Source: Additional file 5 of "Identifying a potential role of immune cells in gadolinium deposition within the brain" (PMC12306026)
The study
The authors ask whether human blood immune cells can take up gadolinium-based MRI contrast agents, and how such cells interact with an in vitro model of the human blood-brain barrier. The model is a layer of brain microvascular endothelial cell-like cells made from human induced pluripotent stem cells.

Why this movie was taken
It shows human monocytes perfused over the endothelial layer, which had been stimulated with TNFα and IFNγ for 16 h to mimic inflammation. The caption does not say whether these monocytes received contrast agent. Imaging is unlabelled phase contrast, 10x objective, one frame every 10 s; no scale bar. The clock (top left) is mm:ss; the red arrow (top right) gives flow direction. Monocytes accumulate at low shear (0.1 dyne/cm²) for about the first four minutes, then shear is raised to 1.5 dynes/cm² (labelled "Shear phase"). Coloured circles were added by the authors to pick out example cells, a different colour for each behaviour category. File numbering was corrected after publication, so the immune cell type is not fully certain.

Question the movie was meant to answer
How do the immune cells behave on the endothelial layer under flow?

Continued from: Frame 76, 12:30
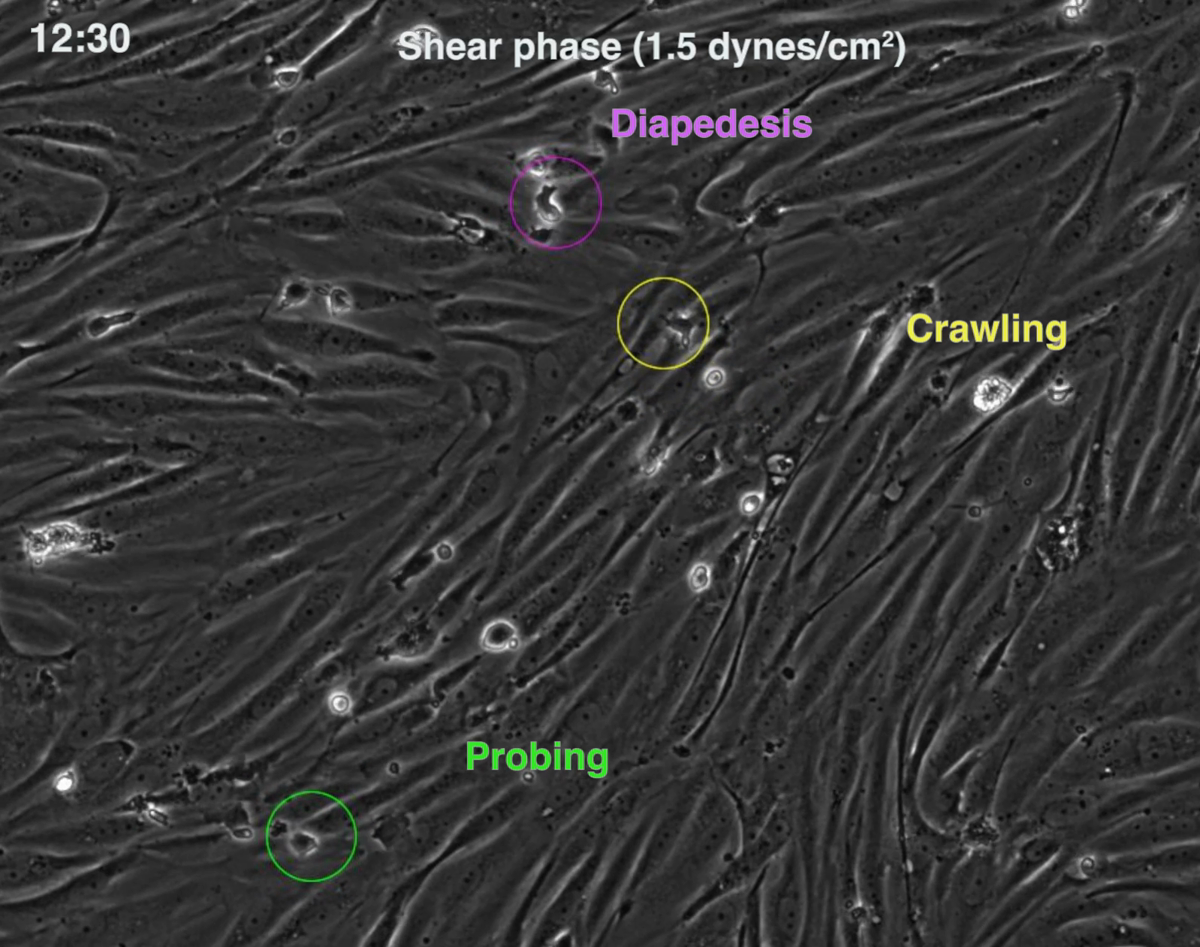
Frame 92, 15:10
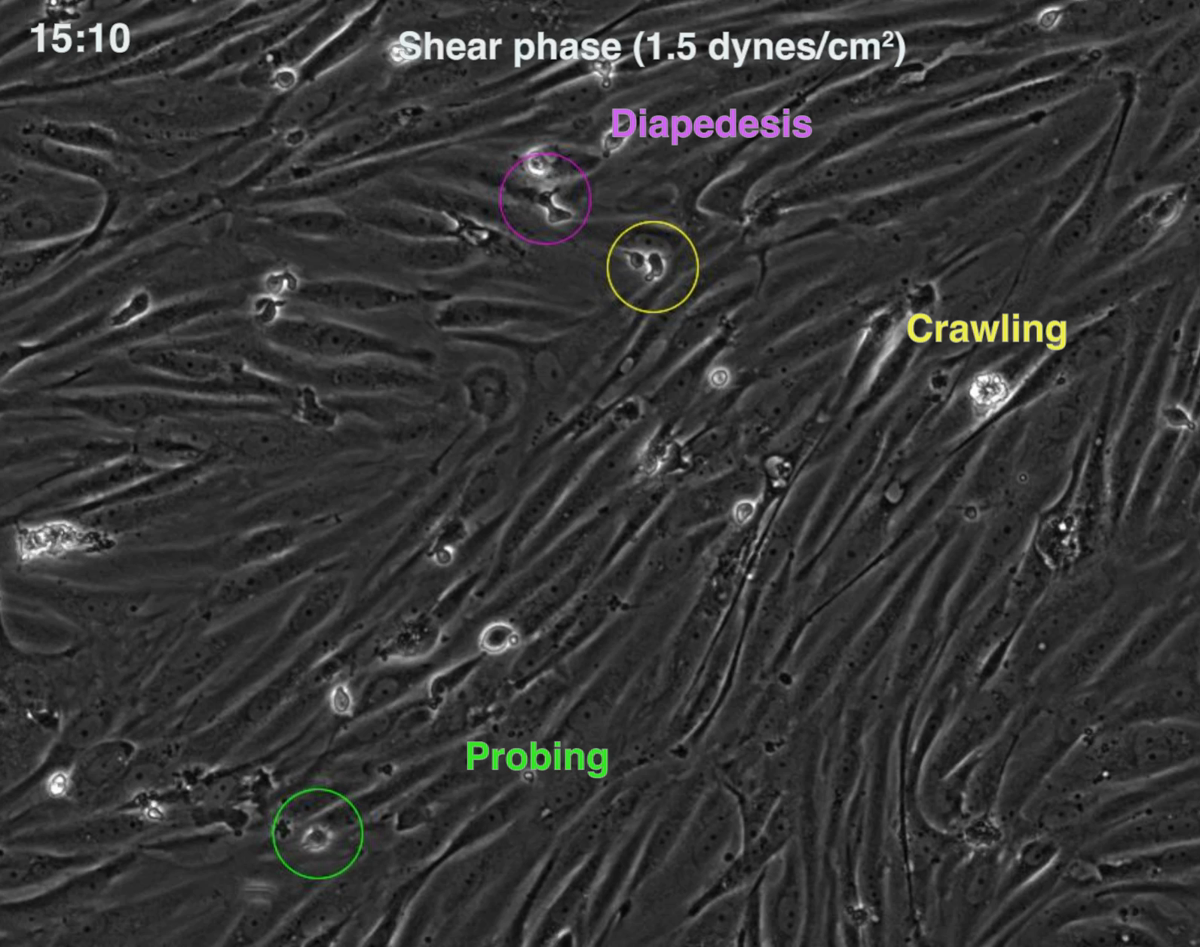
The cell marked diapedesis now shows the best sign of passing into the endothelium, while its neighbours keep searching the surface. By 13:50 it has a rounded, bright-rimmed lobe joined to a dark part by a narrow neck. From about 14:30 a flat, dark patch grows on the far side of that neck as the lobe's bright edge shrinks, by nearly half at 15:10, when the lobe is pointed. That is what a monocyte squeezing through a small pore should look like, with a raised part still above and a flattened part beneath, though the movement of the cell's bulk along the surface is not excluded.

The small dark monocyte that had visited this site leaves it by 13:20, crawls about three cell diameters over the next two minutes, and by 15:10 lies against the marked crawling cell. Its visit was brief, so it did not follow the first cell through a loosened junction.

The crawling cell advances about two diameters, alternating between dark and bright-edged forms, so darkness alone is again poor evidence of crossing. The probing cell alternates between oval and ring with little net travel, and the endothelium shows no gaps.

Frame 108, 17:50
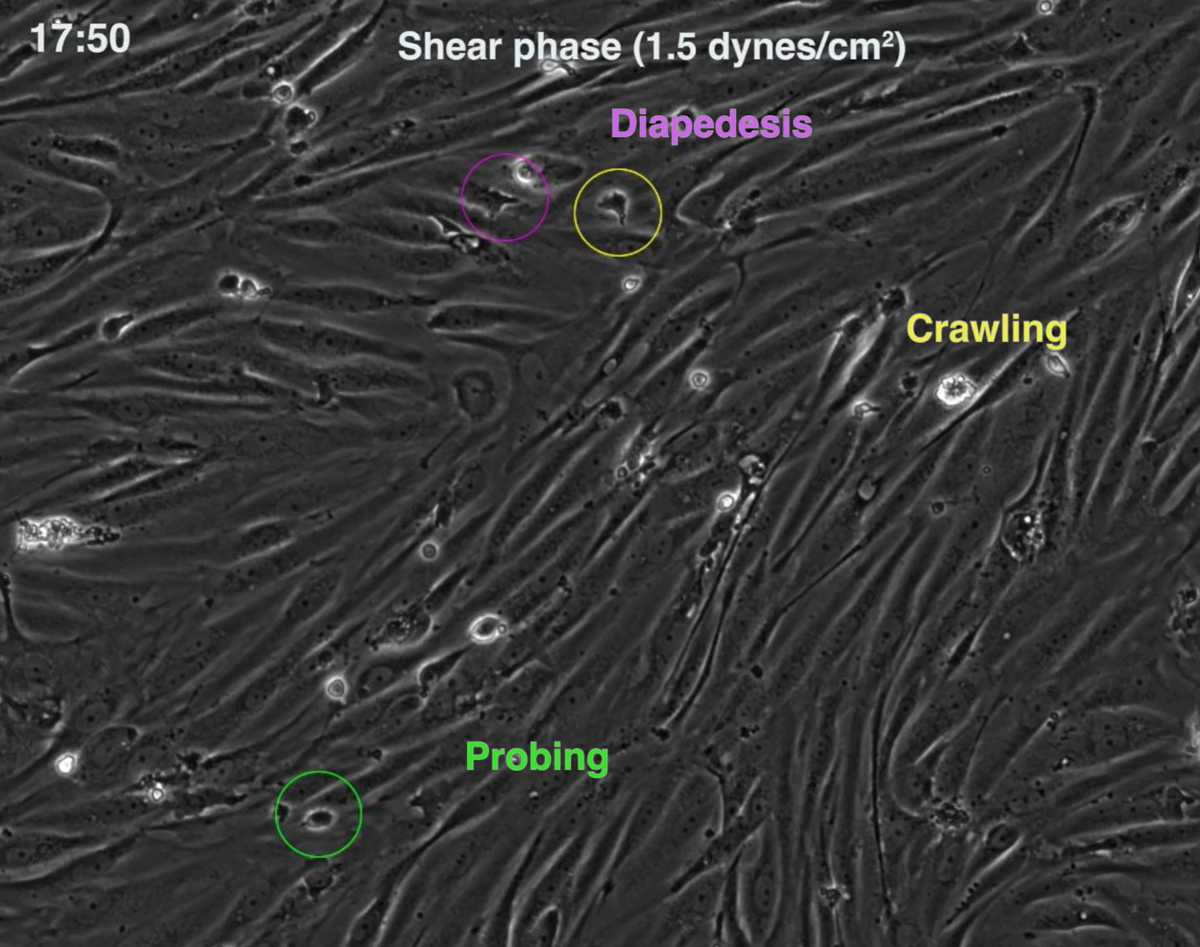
The diapedesis cell appears to complete the transfer of its body, and the two monocytes that met at 15:10 have parted. Its bright-edged lobe thins to a tail by 15:40 and is almost gone by 16:10, while the dark part beyond the neck elongates; by 16:30 only a thin, jagged, dark shape without bright edges remains. Since about 14:30 this has taken some two minutes. One part emptying as the other fills fits the last of the cell slipping under, more strongly than darkening alone, but depth is not measured and flattening on top remains possible. The bright, round body beside it belongs to, or sits on, the lens-shaped endothelial cell present before perfusion.

The pair is entwined until about 16:00; then a dark body moves off, drawing out a thin tail still touching a bright, round cell at 17:00. The tail has let go by 17:20 and largely shortened by 17:50, after the dark cell has advanced about two diameters. Actin probably pulls the front while myosin retracts a rear held by adhesion. Which of the two the circle now follows is uncertain.

The probing cell stays a compact oval, without travelling. On the right, another monocyte crawls several diameters inward.

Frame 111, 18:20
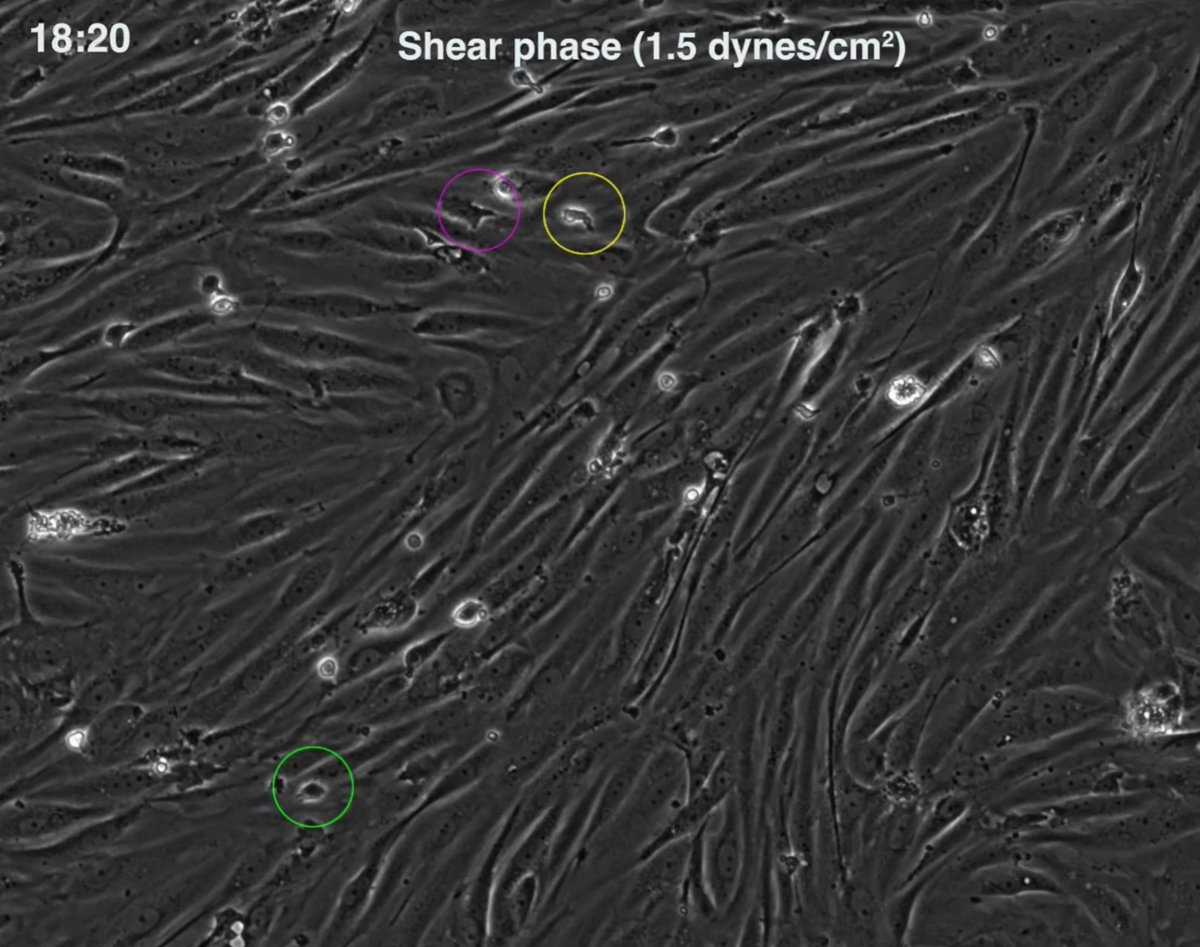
The crawling monocyte switches shape faster than it travels, so its optical contrast reports flattening and rounding more than depth. It is dark and jagged at 17:50, gains a bright edge by 18:00 and a raised, bright-edged body by 18:10 that persists at 18:20. Against its endothelial neighbours it gains only about half a cell diameter, heading toward the diapedesis cell. Actomyosin contraction after actin-driven spreading is the probable cause.

The diapedesis cell, by contrast, stays thin, dark and fixed. That is compatible with lying beneath the endothelium, but the crawler's quick reversal shows again that darkness cannot prove it.

Further left, two touching monocytes swing from side by side to one above the other, the dark member shifting around its bright partner, probably by crawling while attached. On the right, two other monocytes each edge forward slightly while changing shape.

The probing cell stays compact and in place. The image has shrunk slightly, so other apparent shifts are not migration. No marked cell detaches.

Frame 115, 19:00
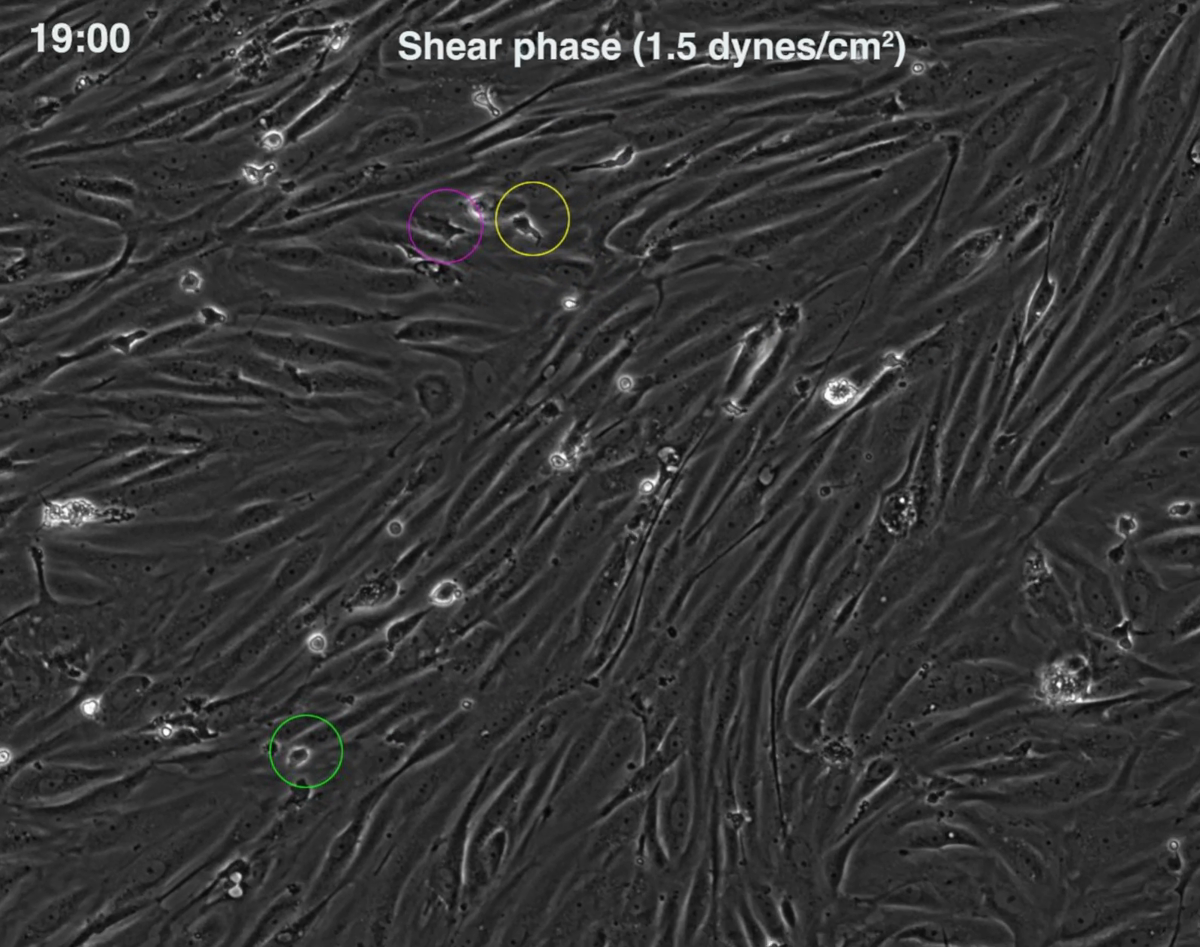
The attached monocytes keep cycling between flat and rounded forms, and a separating pair shows again that contrast follows shape more than depth. Further left, the touching pair parts by 18:50: the upper, dark member crawls about one diameter away and becomes a round, bright-rimmed body, while its bright partner stays and turns dark and irregular. Their contact was therefore temporary, and neither change need mean crossing. Actin-driven spreading and myosin-driven contraction probably underlie both.

The crawling cell flattens again into a darker, bent body and edges roughly half a diameter closer to the diapedesis cell, without visible contact. That cell keeps both its place and its jagged, dark outline throughout, while the crawler beside it remodels within tens of seconds. Such stillness is consistent with a cell lodged beneath the endothelium, though a quiet, flattened cell on top would look the same.

On the right, one monocyte advances about a diameter along an endothelial cell's margin. The probing cell holds, slightly reshaped. Further monocytes at the right edge appear because the view widens, so they are not fresh captures. No marked cell detaches.

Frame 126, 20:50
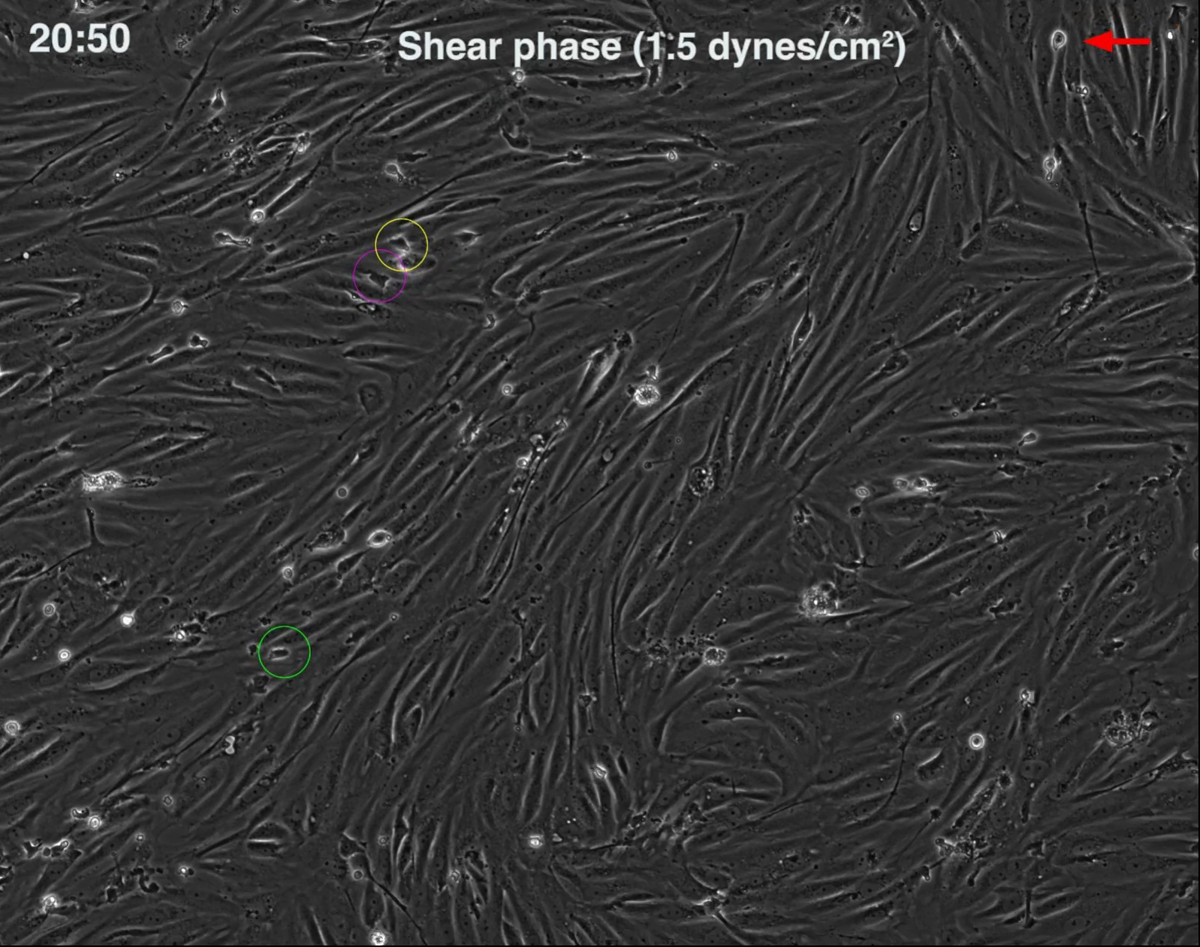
The crawling monocyte has reached the diapedesis site and gone around it, without visibly entering the endothelium. By about 19:40–20:00 it is on the lens-shaped endothelial cell, against that cell's bright, round body, and by 20:50 lies on its far, upper side, a net gain of roughly two cell diameters. Actin-driven protrusion with integrin turnover is the likely motor, though this stretch runs partly downstream, so drag could help. A second unmarked monocyte crawls the same way further upstream, possibly drawn by shared chemokine or simply biased by flow.

The diapedesis cell stays put, and by 20:40 is a shorter, more compact dark body with brighter margins. It is therefore still remodelling, and part of it may be thicker or nearer the surface; this neither confirms nor excludes a position beneath the layer.

Toward the middle, a small monocyte crawls along an elongated endothelial cell, reaches the large bright body present before perfusion by about 20:00 and works along its edge, perhaps sensing a damaged cell. The probing cell stays in place, slightly elongated. The extra monocytes at the edges come from the wider view, not new capture.

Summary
The cytokine-stimulated brain endothelium captures monocytes, and shear then selects those anchored firmly enough to stay. In other work, selectins and integrins binding VCAM-1 and ICAM-1 do this; none is labelled here. Monocytes arrived around 00:50 under 0.1 dyne/cm². Most passed or bound briefly, and clusters formed and broke up. From about 02:00 a minority held their places; some flattened by 02:40–03:00, and one had probably begun creeping upstream by 04:10. When shear rose to 1.5 dynes/cm² at 05:00, most round cells were gone by 05:10–05:20, while the flattened ones followed stayed. Survivors polarised and migrated by 06:20, probably using actin protrusion, myosin contraction and integrin turnover. The cell marked crawling changed shape and direction, moving both with and against the flow, and reached the diapedesis site by 20:50. The probing site began as two monocytes; one left by 11:10 and the other reshaped in place. The cell marked diapedesis slid along an endothelial margin, reshaped repeatedly, then emptied a bright-rimmed lobe into a dark, flat part across a narrow neck between about 14:30 and 16:30. The endothelium showed no visible gaps.

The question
The movie answers partly. Under flow, these cells (taken to be monocytes) bind reversibly, arrest, resist higher shear, crawl, probe and probably cross. Arrest is shown by cells keeping their endothelial neighbours (02:00–04:10), and shear resistance by comparing 05:00 with 05:20–05:30. Crawling is clear, including upstream (05:20–06:20, 09:20–12:30, 17:00–20:50), as is reshaping without travel in the probing cell (11:10–20:50), though probing as a function is inferred. Diapedesis is the authors' label; the transfer at 14:30–16:30 supports it better than darkness does, but depth is not measured. One movie cannot give frequencies, show an effect of inflammation without an unstimulated control, or address contrast agent.

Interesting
1. Flattening before the shear rise may predict retention. Of six round monocytes that had held for 30 s before it, three were lost by 06:00, one slipping slowly downstream from 05:20; three stayed, whereas the flattened cells followed all stayed. Lower drag and more bonds could explain this. Confidence is moderate, since few cells were followed. Test: measure spread area before the rise against survival, with and without integrin blockade.

2. Crawling monocytes switch between dark and bright-edged forms within tens of seconds (17:50–18:20), so darkness may overcount crossing. Flattened crawling cells also hampered automated detection of crossing macrophages [PMC11999694]. Shrinkage of a raised lobe as a dark part grows beyond a neck may be a better sign. I am confident of the switching, less so of the criterion. Test: label monocyte membranes and endothelial junctions, then image in confocal stacks under flow.

3. Monocytes repeatedly visit one another and the diapedesis site: one touches it by 11:20 and leaves by 13:20, and thin strands link parting cells at 10:10 and 17:00. Adhesion between leukocytes or local chemokine could explain this, but chance or flow bias could too; confidence is low. Test: compare tracks with simulated random encounters, and block PSGL-1, L-selectin or chemokine receptors.

